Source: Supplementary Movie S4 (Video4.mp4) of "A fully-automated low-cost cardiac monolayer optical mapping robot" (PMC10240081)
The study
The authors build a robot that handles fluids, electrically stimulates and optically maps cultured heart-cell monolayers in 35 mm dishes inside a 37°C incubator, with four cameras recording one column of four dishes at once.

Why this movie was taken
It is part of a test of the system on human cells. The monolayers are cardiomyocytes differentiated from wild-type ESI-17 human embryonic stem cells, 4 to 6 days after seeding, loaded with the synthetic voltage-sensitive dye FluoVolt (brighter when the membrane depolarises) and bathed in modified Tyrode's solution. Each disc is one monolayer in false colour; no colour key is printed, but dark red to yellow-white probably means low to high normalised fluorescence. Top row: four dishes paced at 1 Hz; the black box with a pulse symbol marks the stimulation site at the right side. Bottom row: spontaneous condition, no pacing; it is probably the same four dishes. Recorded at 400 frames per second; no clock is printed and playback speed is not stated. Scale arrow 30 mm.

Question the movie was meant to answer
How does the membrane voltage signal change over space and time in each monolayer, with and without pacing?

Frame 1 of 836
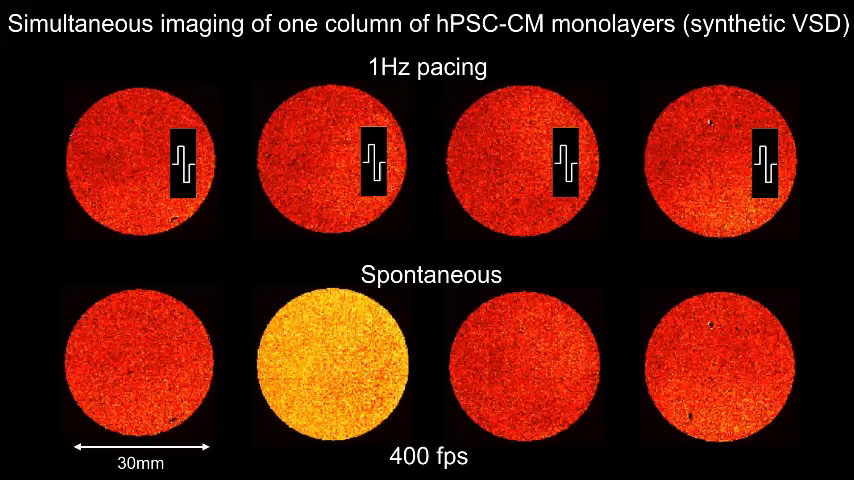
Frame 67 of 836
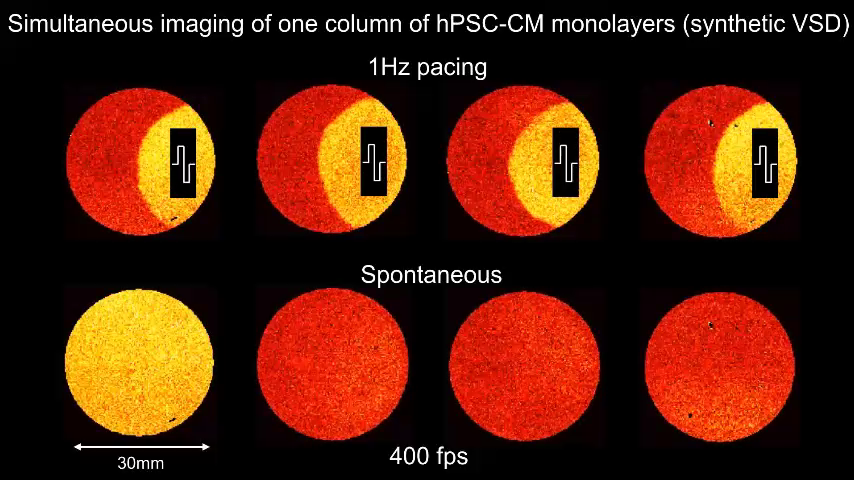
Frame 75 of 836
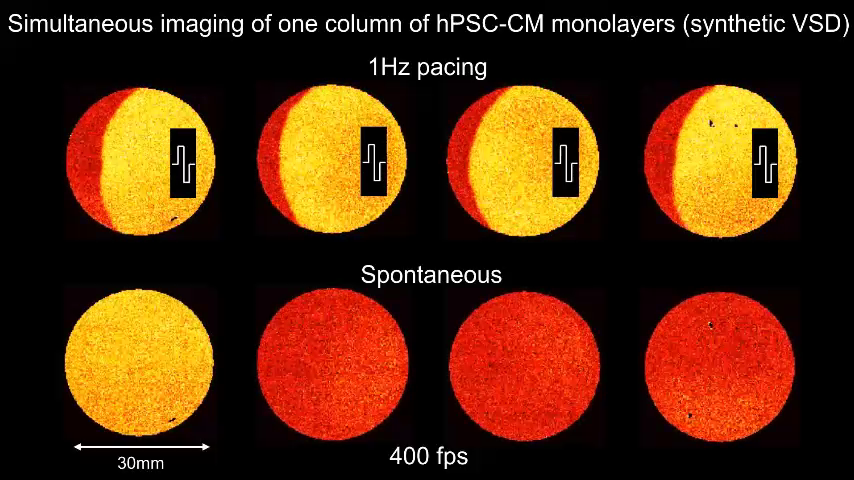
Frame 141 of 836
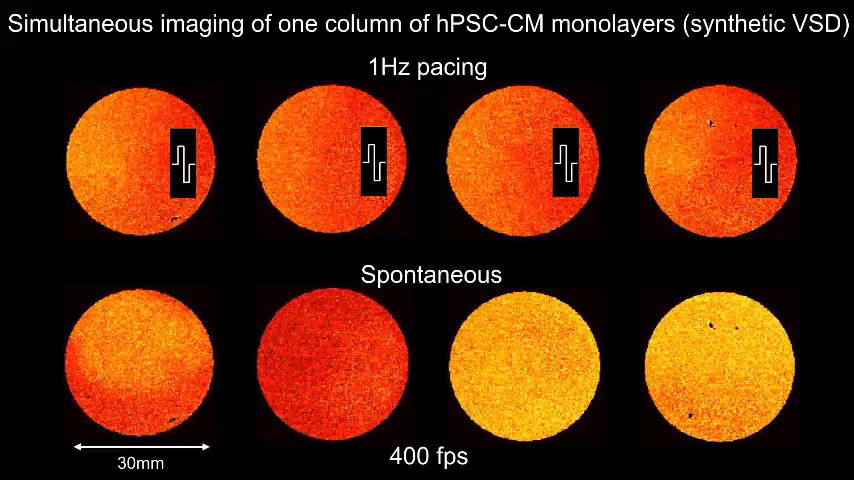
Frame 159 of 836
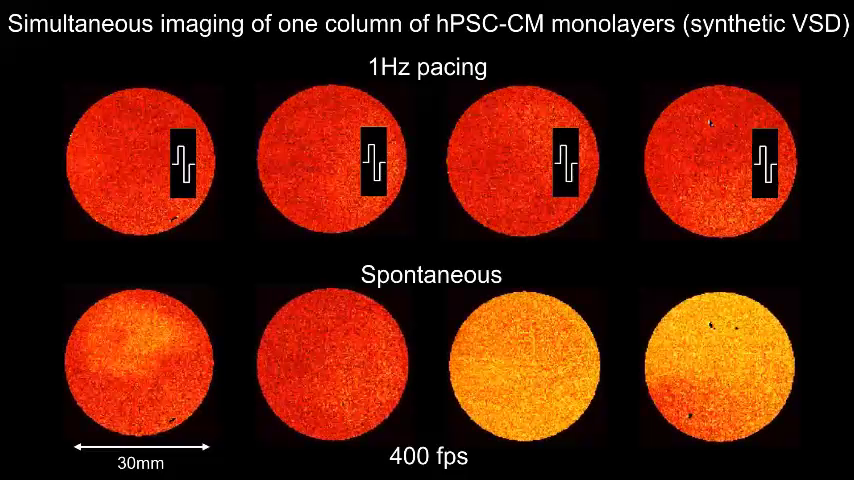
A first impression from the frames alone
Two pacemaker sites drift in phase, which suggests the recording catches a transient handover between pacemakers. Seen: the upper-rim patch fires about 30, 23 and 15 frames after the lower-left site on three successive beats, and each site brightens slowly before firing. Established: a faster focus in a coupled excitable sheet normally captures a slower one, so free phase drift should last only while each site fires before the other's wave arrives. Inference: the upper site's period is about 7 to 8 frames shorter. One beat earlier its lag would have been about 37 frames, close to the time a wave needs to cross the dish at 0.8 to 1 mm per frame. The lower site may therefore have captured the upper one until just before the recording. If so, something changed the relative rates within the previous few seconds, such as light onset, warming or the end of pacing. The upper site should take the lead about two beats after the movie ends, then capture the lower one.

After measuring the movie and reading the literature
Two natural pacemakers compete in one heart-cell sheet
In one of four unpaced dishes of human heart cells, two spots on the rim each start a wave on all three recorded beats, and the later spot catches up by about half, as expected of two independent pacemakers with slightly different rates; the recording is too short to show whether the lead ever changes hands.

The test that the handover story needs, a longer recording of this dish, does not exist, and one available measurement goes against it. The observation itself mostly holds.

Heart-cell sheets beat unpaced because some region depolarises first and sends a wave across the rest. In one of four unpaced dishes of Movie S4, two regions do so on three of three beats, at the lower-left and upper rim, 26 mm apart; their waves meet and annihilate. The other three dishes have one focus each.

The reader's timing is right within about two frames. The upper site fires 29.0, 21.1 and 14.3 frames after the lower, or 145, 106 and 71 ms, taking the paced 200-frame cycle as 1 s. The upper patch is very unlikely to be the lower wave arriving by a hidden path: in the lower part of the sheet that wave's pattern is unchanged (slopes 1.004, 1.009) while the lag halves, and it would need about 47-48 frames to arrive, by extrapolation. A time-base fault is unlikely for the same reason.

Brightening before firing is found at the lower site only (99th percentile of the sheet, against 73rd at the upper), and rim areas without a focus also brighten.

The premise of the handover is sound: a faster focus can drift freely only while each site fires before the other's wave arrives. But the longer arrival time puts the last possible captured beat two to three beats before the first visible one. All four unpaced dishes shorten their second interval by 3.1-4.0 frames, while paced dishes vary by about 0.5. That looks like a shared drift, but its cause is untested; recording order was not found in the text, and the unpaced sheet of Video3 shows no such trend. It also does not help the story: the lower site speeds up more than the upper, so the rate difference is steady or shrinking (7.9 then 6.9 frames, near measurement error). Three beats cannot separate a one-off handover from fluctuation or repeated exchange of lead, and no change of lead is seen.

The passages read mention spontaneous imaging, and Figure 4 plots only paced dishes. Nearest known is PMC9541716, where rim foci in mouse cultures switch often; switching sites are also known in rat sheets and translocations in stem cell-derived cultures. What is left is a human sheet with two co-firing foci and a measured lag: a new case of a known kind.

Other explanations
Rivals to the two-focus reading:
1) Delayed breakthrough of the lower wave, for example by a path outside the 30 mm crop: about 3%. Against: the lag halves while conduction elsewhere is unchanged. The area outside the crop cannot be seen.
2) Time-base, dropped-frame or compositing artefact: about 2% for the lag drift. Against: both sites are in one recording, the lag changes by a factor of two, and a 1.2% compression would give activation slopes near 0.988, not 1.004-1.009; paced rows hold 200 frames.
Rivals to a one-off handover, which overlap:
3) Ordinary beat-to-beat variation of two foci around a mean lag: about 35%. For: two intervals only; shifting foci are known in such cultures. Against: both steps have the same sign and similar size.
4) Repeated exchange of lead (modulated parasystole) with no triggering event: about 30%; not separable in three beats.
5) Last paced beat set the initial phases: cannot tell; the order of paced and unpaced recordings was not found.

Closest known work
NEAREST: PMC9541716 (opened, passages read): murine ventricular cell cultures; activity starts at the edge, the origin switches frequently, and the authors explain it as another region taking over when the primary one slows. Same: rim foci, rate-based takeover. Differs: mouse, electrode array too sparse to locate the focus, origin described per excitation. LEFT AS NEW: two co-firing rim foci in one human stem cell-derived sheet, with both waves mapped on each of three beats and a measured falling lag.
PMC4452796 (opened, passages): neonatal rat monolayers, optical mapping, about 1-3 activation sites in 30 s, taking turns at driving the sheet.
PMC8920264 (opened, passages): pacemaker translocations in 2D stem cell-derived cardiomyocyte cultures; statistics, no phase drift in the passages read.
PMC9135279 (opened, passages): software for the same translocations.
PMC12900431 (opened, passages): phase-response curves of human iPSC-cardiomyocyte spheroids and a parasystole model with conduction delay; same two-oscillator logic, no two-focus sheet in the passages read.
PMC5339708 (opened, passages): hESC-cardiomyocytes on arrays, source at the array edge stable for 20 min and changing over days.
PMC8446431 (opened, passages): mapped hiPSC-cardiomyocyte sheets; nothing relevant on rate change.

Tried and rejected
Global trace of S1 as a clock for each site: mixes both foci, replaced by local times. Pre-firing brightening as a pacemaker signature: lower site only, not specific. Shared acceleration as the reason for the upper site's faster rate: came out against, since the lower site speeds up more. First regional interval test failed because downstroke crossings were counted; redone with an upstroke criterion. The S2 third-beat 'period' in a check is an artefact of the movie ending before that beat completes; a check gives the valid interval. Upstroke duration at foci against elsewhere: no difference at 2-frame sampling. Literature on light-induced rate change: nothing relevant found. Not run: activation map of the Video3 unpaced sheet; action potential duration as a second time-base check.

